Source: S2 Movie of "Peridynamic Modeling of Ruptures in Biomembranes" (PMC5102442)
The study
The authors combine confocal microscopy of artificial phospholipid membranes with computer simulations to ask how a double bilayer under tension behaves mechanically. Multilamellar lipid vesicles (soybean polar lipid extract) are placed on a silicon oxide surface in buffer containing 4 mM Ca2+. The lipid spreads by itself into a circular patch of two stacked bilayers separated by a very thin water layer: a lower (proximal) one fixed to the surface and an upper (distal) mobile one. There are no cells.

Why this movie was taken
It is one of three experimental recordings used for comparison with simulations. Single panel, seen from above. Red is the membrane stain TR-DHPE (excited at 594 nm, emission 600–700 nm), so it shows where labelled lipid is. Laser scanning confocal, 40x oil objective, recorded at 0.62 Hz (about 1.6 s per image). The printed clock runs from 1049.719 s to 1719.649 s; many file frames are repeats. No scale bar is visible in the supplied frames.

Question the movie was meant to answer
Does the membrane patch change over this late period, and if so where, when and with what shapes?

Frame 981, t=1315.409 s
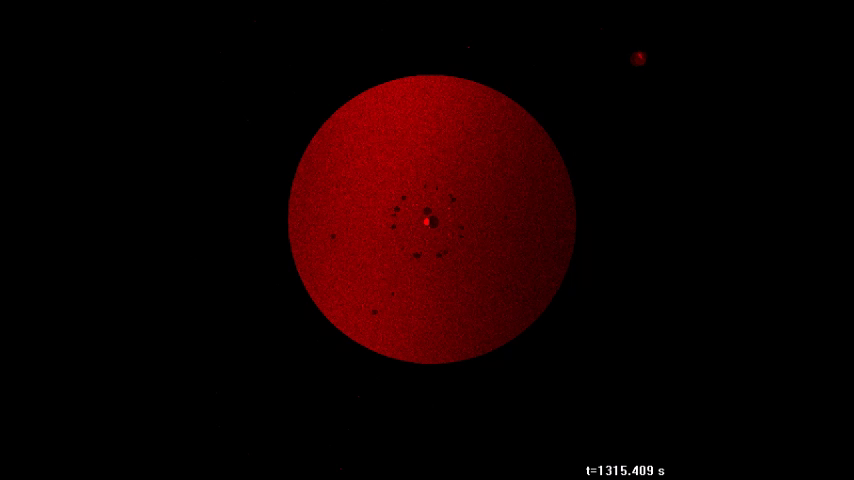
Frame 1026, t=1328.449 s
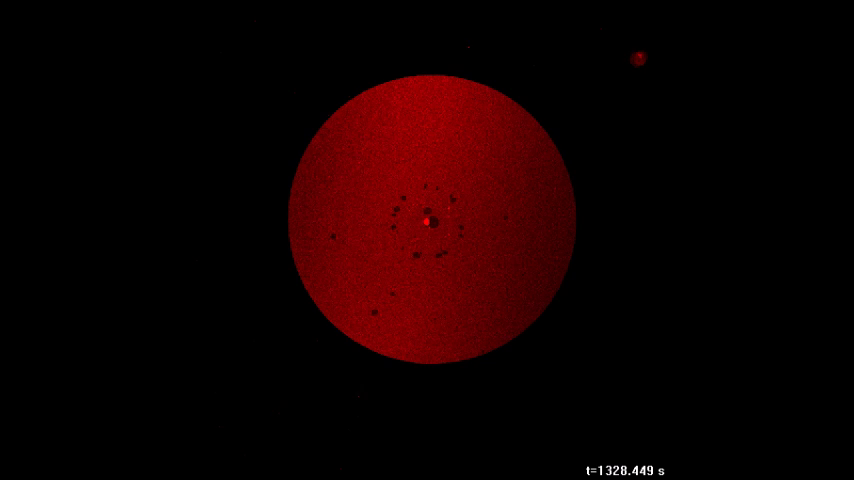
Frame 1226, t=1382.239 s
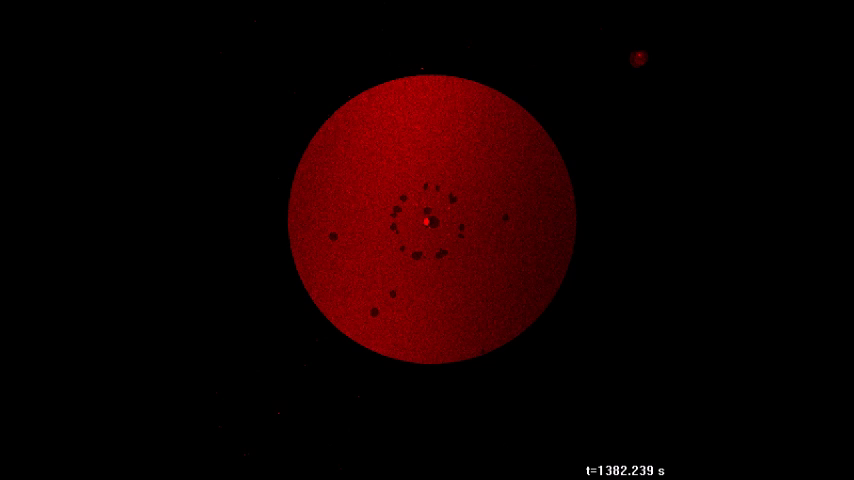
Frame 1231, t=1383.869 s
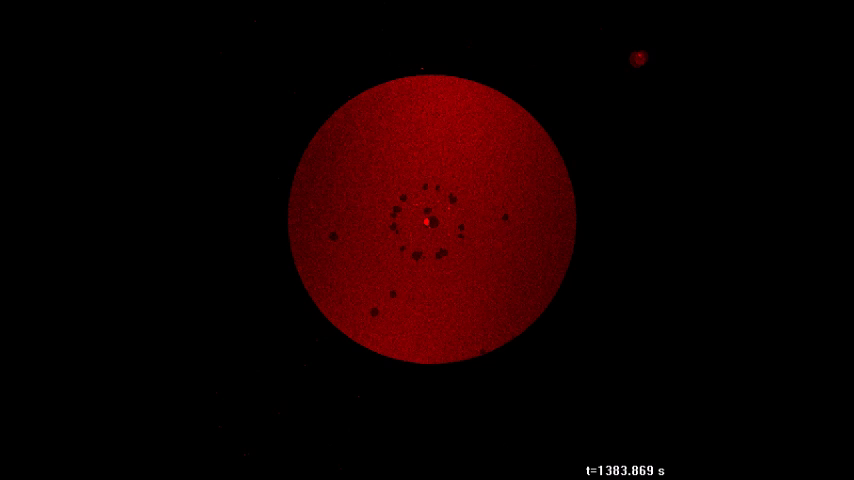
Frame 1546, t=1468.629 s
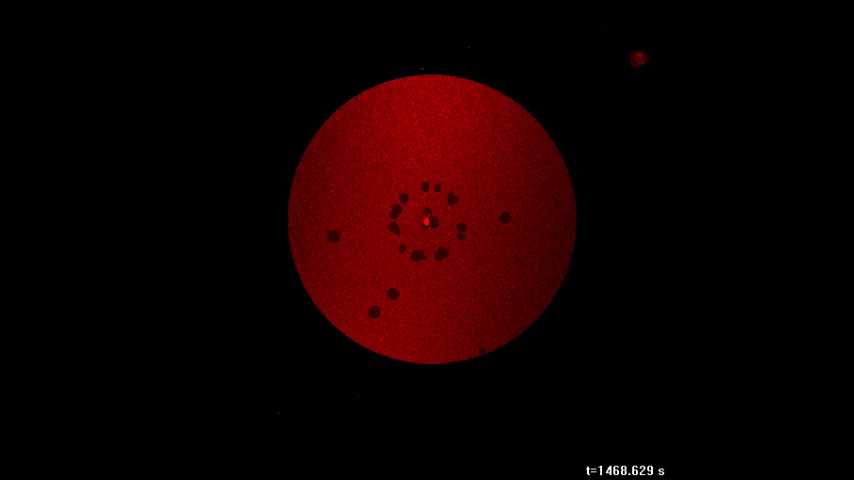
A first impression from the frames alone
Central openings stop growing, and the spot above the lump may partly reseal, while ring pores a short distance away widen. In the frames the spot above the lump enlarges up to about 1270-1315 s. In the contact sheets it then looks smaller and paler by about 1450 s and stays small. The first flank hole stops growing and may shift slightly around the lump. Over the same period every ring opening widens, and a new hole opens on the lump's other flank. One sheet under one tension should not close some pores and open others. Inference: the ring openings may mechanically isolate the inner disc, so its tension falls and line tension closes its pores. The inner holes may also exchange area with each other. The notes stop following this spot after about 1187 s. The size change is only a few pixels, so it needs measuring.

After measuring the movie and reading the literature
Two central membrane holes stall; neither reseals
In one recording of a tense double lipid sheet, 2 of 19 holes, both beside the nearly used-up lipid source, almost stopped growing while the other 17, including a third hole beside the source, grew at least threefold; neither stalled hole lastingly closed.

The recording shows one double lipid sheet after its central vesicle lump has nearly run out; dark holes mark missing upper bilayer. The first reader thought the spot above the lump partly closed and that the ring of pores had cut the inner disc off from tension.

The stall is real in this one movie. Of 19 patches followed from 1410 s, 2 barely change (x1.18 and x1.09) and 17 grow 3.3-fold or more. The upper spot stays at 41.0 +- 1.8 px after 1315 s. The right flank hole still gains 2.6 px/100 s, so it is nearly, not fully, stalled; 4 of 4 free pores gain radius 24-30 times faster and pass through both stalled sizes, so size does not decide.

Lasting resealing is not supported. Integrated depth and floor show no trend, and a 10 % linear shrink would read 36 px. Against a perfectly flat trace, late sizes are 4-12 % lower at all six thresholds, and a dip near 1390-1450 s recovers. A loss below roughly 10-12 % cannot be excluded.

Ring isolation is contradicted. The upper spot stops at about 1241 s and the right hole slows at about 1265 s; the ring takes off at about 1295 s. The ring's inner edge moves inward on 7 of 7 measurable rays. A left flank hole inside the ring grows from 0 to 109 px.

The cause is untested. I first thought both holes were footprints of withdrawing lump lobes. The direct overlap test went against that: 0-2 % overlap for the upper spot, 39-68 % for the right hole. What remains is a locally held rim, about 40 %, or local relaxation by leftover lipid, about 30 %. Neither easily explains the left hole growing at the same lump. Ring seeds, pinned in the paper's account, did grow, so a held rim would need stronger pinning here. No movie images pins, rim structure or tension.

It does not generalise on present evidence: 0 of 2 other movies give a match, and the dark collar at the S3 lump enlarges (432 to 554 px).

The paper describes circular growth and merging and leaves the visible central holes in Fig 3g-i undiscussed. Its zero-shear simulation opens the centre by Fig 3l, but Fig 4a-c shows much of the centre closed while other pores open, so unequal opening is not foreign to the model. A later article says pinned distal regions stay intact during rupture. What is left as new is a measured near-stall of 2 of 19 holes, in order before general growth, in one sheet.

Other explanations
(1) Local relaxation by remaining source lipid: about 30 %. For: both stalled holes are within about 10 px of a persisting lump; lump signal drifts down from 3,645 to about 3,000-3,200 after 1190 s. Against: the left hole touches the same lump and grows, so feeding would have to be one-sided. Untested: lipid flow.
(2) Lump footprint: about 10 %, and only for the right hole.
(3) Ring isolation of the inner disc (first reader): about 4 %. Against: stall comes first; the left hole inside grows; the ring advances inward on 7 of 7 rays; openings are absent on 3 of 18 directions at the end, so bridges remain.
(4) Partial resealing: about 4 %. Late sizes 4-12 % smaller at all six thresholds are for it; depth slope, floor and the a check ratio are against it.
(5) Area exchange among inner holes: about 2 %. Upper plus right rises 2.3 px/100 s while left rises 28.
(6) Focus, glow or compression: about 10 %. May shape the early trend and the 1390-1450 s dip; does not explain a stalled hole adjoining a growing one.

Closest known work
Nearest: PMC5102442 (source, opened). Same: this recording, circular pores from pinned sites after the reservoir is nearly used. Differs: all pores are described as growing; left as new is only the measured near-stall of 2 of 19 holes and its order before general growth.
PMC8399221 (opened at passages). Same: regions of the distal sheet pinned to the proximal one remain intact during rupture. Differs: no stalled round holes at the source in the passages read.
PMC6458407 (opened at passages). Same: pores in a simulated bilayer may close, stay or grow. Differs: nanometre scale and size-dependent; here size does not decide.
PMC8188222 (not opened, search entry only): resealing in charged vesicles.
The original experiments cited by the source (its ref 1) were not found in the search and not read, so stalled pores may be reported there.

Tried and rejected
Lasting resealing above about 10-12 %: rejected by area, depth, floor, six thresholds and injected shrink, but a smaller loss cannot be excluded. Ring isolation: order and inward growth on 7 of 7 rays. Lump footprint for both holes: my own earlier reading, rejected for the upper spot, partial for the right. Constant summed inner area: rejected. Shift of the flank hole: not seen. Size threshold: rejected, 4 of 4 free pores pass both sizes. Paler floor as partial closure: upper spot 0.467-0.482 against 0.42-0.46 in size-matched free pores, steady; blur or glow could do this. Local-annulus normalisation was noisier, with lower areas near frames 1251 and 2151-2301. Generality: S3 collar grows, against. Not measurable here: rim structure, tension, lipid flow, membrane height.

